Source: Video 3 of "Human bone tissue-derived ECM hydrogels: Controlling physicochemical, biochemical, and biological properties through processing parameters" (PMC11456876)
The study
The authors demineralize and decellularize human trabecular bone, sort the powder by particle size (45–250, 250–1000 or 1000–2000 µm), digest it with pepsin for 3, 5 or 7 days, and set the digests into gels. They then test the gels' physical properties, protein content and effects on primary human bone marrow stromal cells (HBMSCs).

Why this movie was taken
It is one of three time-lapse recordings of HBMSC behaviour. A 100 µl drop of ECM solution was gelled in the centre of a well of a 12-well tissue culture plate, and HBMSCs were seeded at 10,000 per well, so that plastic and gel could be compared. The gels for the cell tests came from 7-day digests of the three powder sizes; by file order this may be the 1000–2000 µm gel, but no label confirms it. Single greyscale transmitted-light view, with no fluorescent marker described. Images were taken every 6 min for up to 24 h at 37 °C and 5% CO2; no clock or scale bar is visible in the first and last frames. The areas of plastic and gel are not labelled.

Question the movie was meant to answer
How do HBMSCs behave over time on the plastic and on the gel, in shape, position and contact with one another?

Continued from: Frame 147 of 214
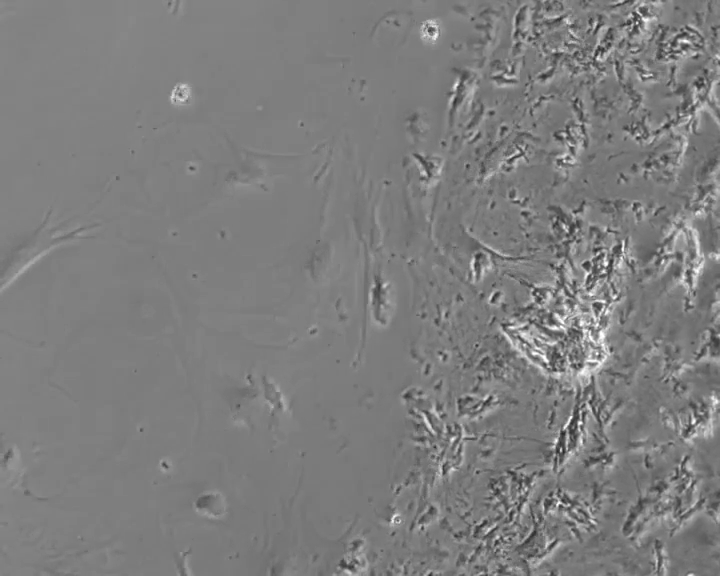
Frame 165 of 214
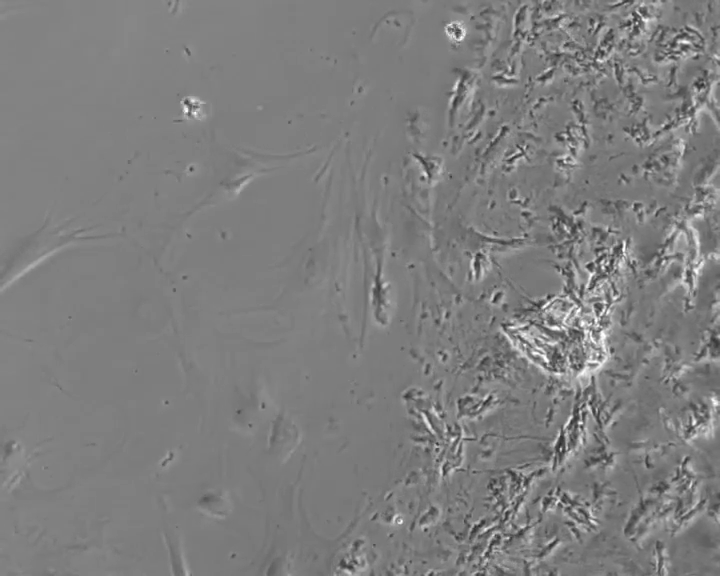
A stromal cell over the matrix abruptly loses a hold. Beside the large mass, the web-like sheet thins, then lets go within one six-minute step about 24 minutes in. It leaves a straight line to the mass, probably a retraction fibre, and a patch that becomes as smooth as bare plastic, so fine matrix there may have been pulled away with it. Such sudden release suggests adhesion failure under stored tension. The curved edge later tightens into a short dark strand, probably as myosin shortens the freed cell. Below the mass, the bundle stays narrow and a second straight line firms up toward the edge fragments, while the flanking fragments begin to ease back.

On plastic, the polygonal cell narrows between an arm toward the gel and a new one opposite. By about frame 161 that new arm meets processes from the outer-border cell and from a thin cell below, the clearest meeting of several cells so far. The knobbly late spreader moves away from the first spreader and smooths into a low oval, so it is crawling and re-spreading rather than failing.

A very flat cell near the lower border develops inward-curving edges and a process reaching the gel margin; adhesion there is possible. The uppermost and gel-edge round cells drift, still lumpy and unspread.

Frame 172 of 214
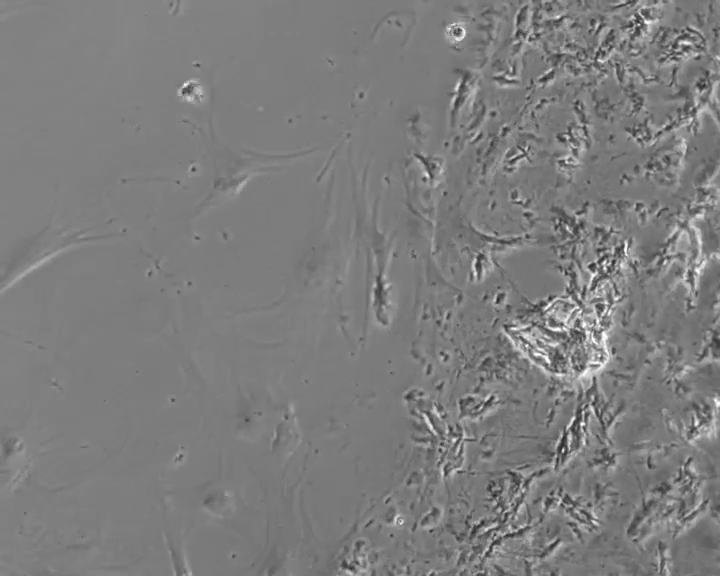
The elongated stromal cell on plastic is changing direction again, and its meeting with two other flat cells ends. Over these 42 minutes its arm away from the gel shortens, while its body broadens into a triangle and its thin process beside the uppermost round cell firms up. The arm toward the gel holds, so adhesion there probably anchors the cell while myosin draws the other end in and actin builds a new corner. Rows of beads mark where the three processes had met, probably retraction fibres breaking up, so that contact lasted under about an hour. The round cell shifts slightly but stays beside the process tip; contact is possible, yet it does not spread.

The gel-edge round cell changes from lumpy to smooth within about 12 minutes and stays smooth, which fits blebbing that has paused, but it still does not spread.

Near the lower border, the flat cell's inward-curving edge fades, perhaps by relaxing or thinning; whether it still holds the gel margin is unclear.

Over the matrix, the straight lines and the short dark strand barely change, consistent with steady tension or simply a settled arrangement.

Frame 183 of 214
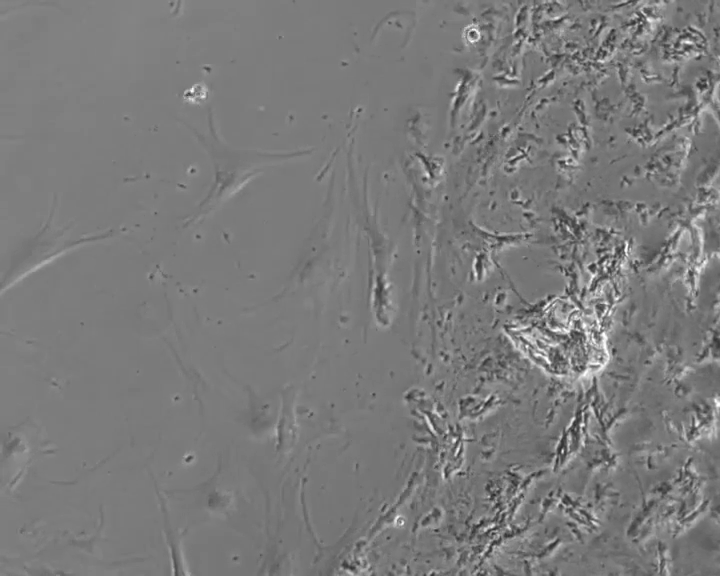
The flattened stromal cells near the gel border are now holding and realigning along it, while tension below the large mass is released. The fine lines to the edge fragments become hard to see, and the fragments that had been drawn toward the lower strands slide most of the way back over these 66 minutes as the strands open. The gel there therefore behaves elastically, and the cell that pulled it has probably lost or moved its holds.

Near the lower border, the flat cell's inward-curving edge returns early and firms up, and by the end a narrow dark process lies along the gel margin. Tension there was therefore probably only briefly relaxed, and adhesion at the margin is likelier. Farther up, a thin cell margin that slanted into the gel gives way to straight lines parallel to the border, which again fits contact guidance.

On plastic, the triangular cell keeps its gel-side arm while its newer corner firms up between inward-curving edges. The uppermost round cell stays next to that tip, but contact is unclear. The late spreader lengthens into ridges beside the first spreader. The gel-edge round cell drifts toward the gel, still smooth and unspread.

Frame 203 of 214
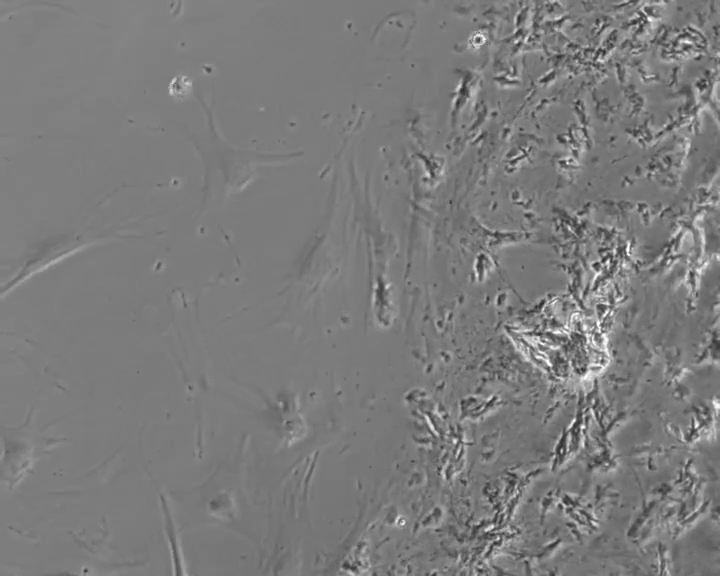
The matrix below the large mass finishes returning to its early arrangement over these 120 minutes. The flanking fragments come back to within a small fraction of a cell width of where they lay near frame 28, and the strands again look as they did before pulling. The deformation there was therefore largely elastic, and no new pulling is evident.

Near the lower border, the flat cell's long curved edge shortens and is replaced about midway by a few short, straight ridges, and the dark process along the gel margin fades. Its hold there was probably transient, so I overrated adhesion at that margin; new actin bundles may now carry tension over a shorter span.

The triangular cell thins gradually. The tail opposite its upper corner fades, while its gel-side arm stays, slightly shorter. The uppermost round cell shifts but remains close to the upper corner without spreading. The first spreader moves up against the late spreader, and the two become one compact cluster, so contact between them is likely. The outer-border cell replaces its upper spike with several fine forward processes, and parallel ridges sharpen in the flat cell along the gel border, probably bundled actin.

Both round cells remain unspread, so their anchorage failure has lasted nearly the whole recording.

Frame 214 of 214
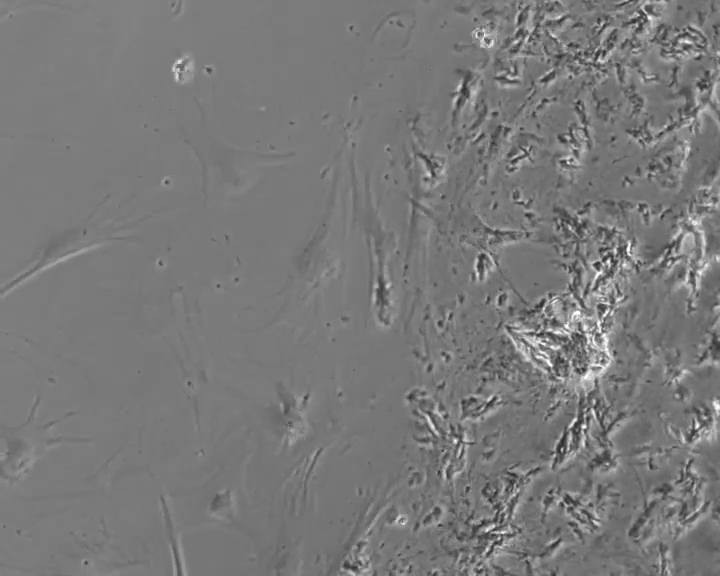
The flattened stromal cells end the recording still remodelling, mostly at their margins. Over these 66 minutes the outer-border cell's forward processes sharpen, mostly early, into a fan of straight, fine lines, probably as thin membrane withdraws between lasting adhesions. The second cell below it, which spread late, extends several long spikes toward the gel. The first and late spreaders stay pressed together as one angular cluster with short points, so their contact lasts to the end. The triangular cell's body loses its raised edge and its upper corner fades, so it is probably flattening further.

At the gel border, a process slants toward the short dark strand, where a faint sheet appears, possibly that contracted cell spreading again. Straight lines also sharpen along the lower gel margin, so a tensed cell may still hold there.

The gel-edge round cell ends with separate lobes, and the uppermost one changes outline repeatedly. My blebbing pause was temporary; with such lasting failure to spread, dying cells are possible. The strands below the large mass stay open and unchanged, so no fresh traction is visible there.

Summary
Bone marrow stromal cells attach, spread and crawl by balancing integrin adhesion, actin protrusion and myosin tension (known biology; none was labelled here). Most cells began round. On plastic, the first spread a thin, even lamella by 24 minutes, and spreading was common on both surfaces by about 1 hour. Early spreaders began polarising by about 1.6 hours. From about 4 hours, flat cells extended, swapped and withdrew processes, and at least one crawled from about 5 to 6.5 hours. Two late cells spread only at about 7 to 8 hours.

Over the matrix, one cell spread early, crawled from about 3 to 8 hours and then flattened against a fragment. Strands below the large mass drew together from about 3 to 10 hours, held until about 15 hours, and opened again by about 20 hours. A spiky cell beside the mass stretched into a sheet at about 11 hours, let go abruptly at 15 hours, and contracted. From 12 hours, narrow cells lay along the presumed gel border. Two round cells remained unspread to the end, about 21 hours.

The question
The movie answers this partly. On plastic, shape and position are fairly clear: round cells (frame 1) become broad and thin (frames 5–17), then polarised, elongated or multi-armed (frames 39–214), repeatedly changing direction. At the gel, some cells flatten (frames 7–17), one crawls (frames 28–101), one stretches between mass and fragment (frames 101–147), and others align with the border (frames 125–214). Fragments hide many outlines there, so speed and spreading cannot be compared fairly. Contacts on plastic vary: three flat cells' processes meet for under about an hour (frames 161–168) and leave beaded remnants, one process stays beside an unresponsive round cell (frames 151–203), and the first spreader and its late-spreading neighbour lie together for hours (frames 79–147, 191–214). No stable network is evident. Few cells appear, the areas are unlabelled, and no cell clearly migrates from plastic onto gel.

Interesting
First, flat cells repeatedly align with the presumed gel border (frames 125–214). The edge may guide them by its shape, stiffness or adsorbed protein. I am moderately sure of the alignment, but not of the cause; in the two companion recordings some cells near the border align and others do not. Orientation could be measured against distance from the edge, comparing gels with matched inert steps of different stiffness.

Second, the matrix is deformed locally and mostly reversibly. Fragments beside the lower strands shift toward them by about 0.4 of a round cell's width, then return. Other collagen gels kept bundles after cell tension was removed (PMC5635002), whereas stretched fibre matrices recoiled when adhesions failed (PMC6414652); this gel looks closer to the second. I am fairly sure of the shift and return, less sure which cell pulled. Labelled fibres or beads, cell-free gels and blebbistatin added late would test it.

Third, attachment is very uneven in time. Two round cells spread only after about 7 hours, while two others stay unspread for about 21 hours, often lumpy. These could be dying, damaged or poorly adhesive. I am fairly sure of the failure, less sure of each cell's continuous identity. Live viability dyes, annexin V and integrin staining would separate these causes.

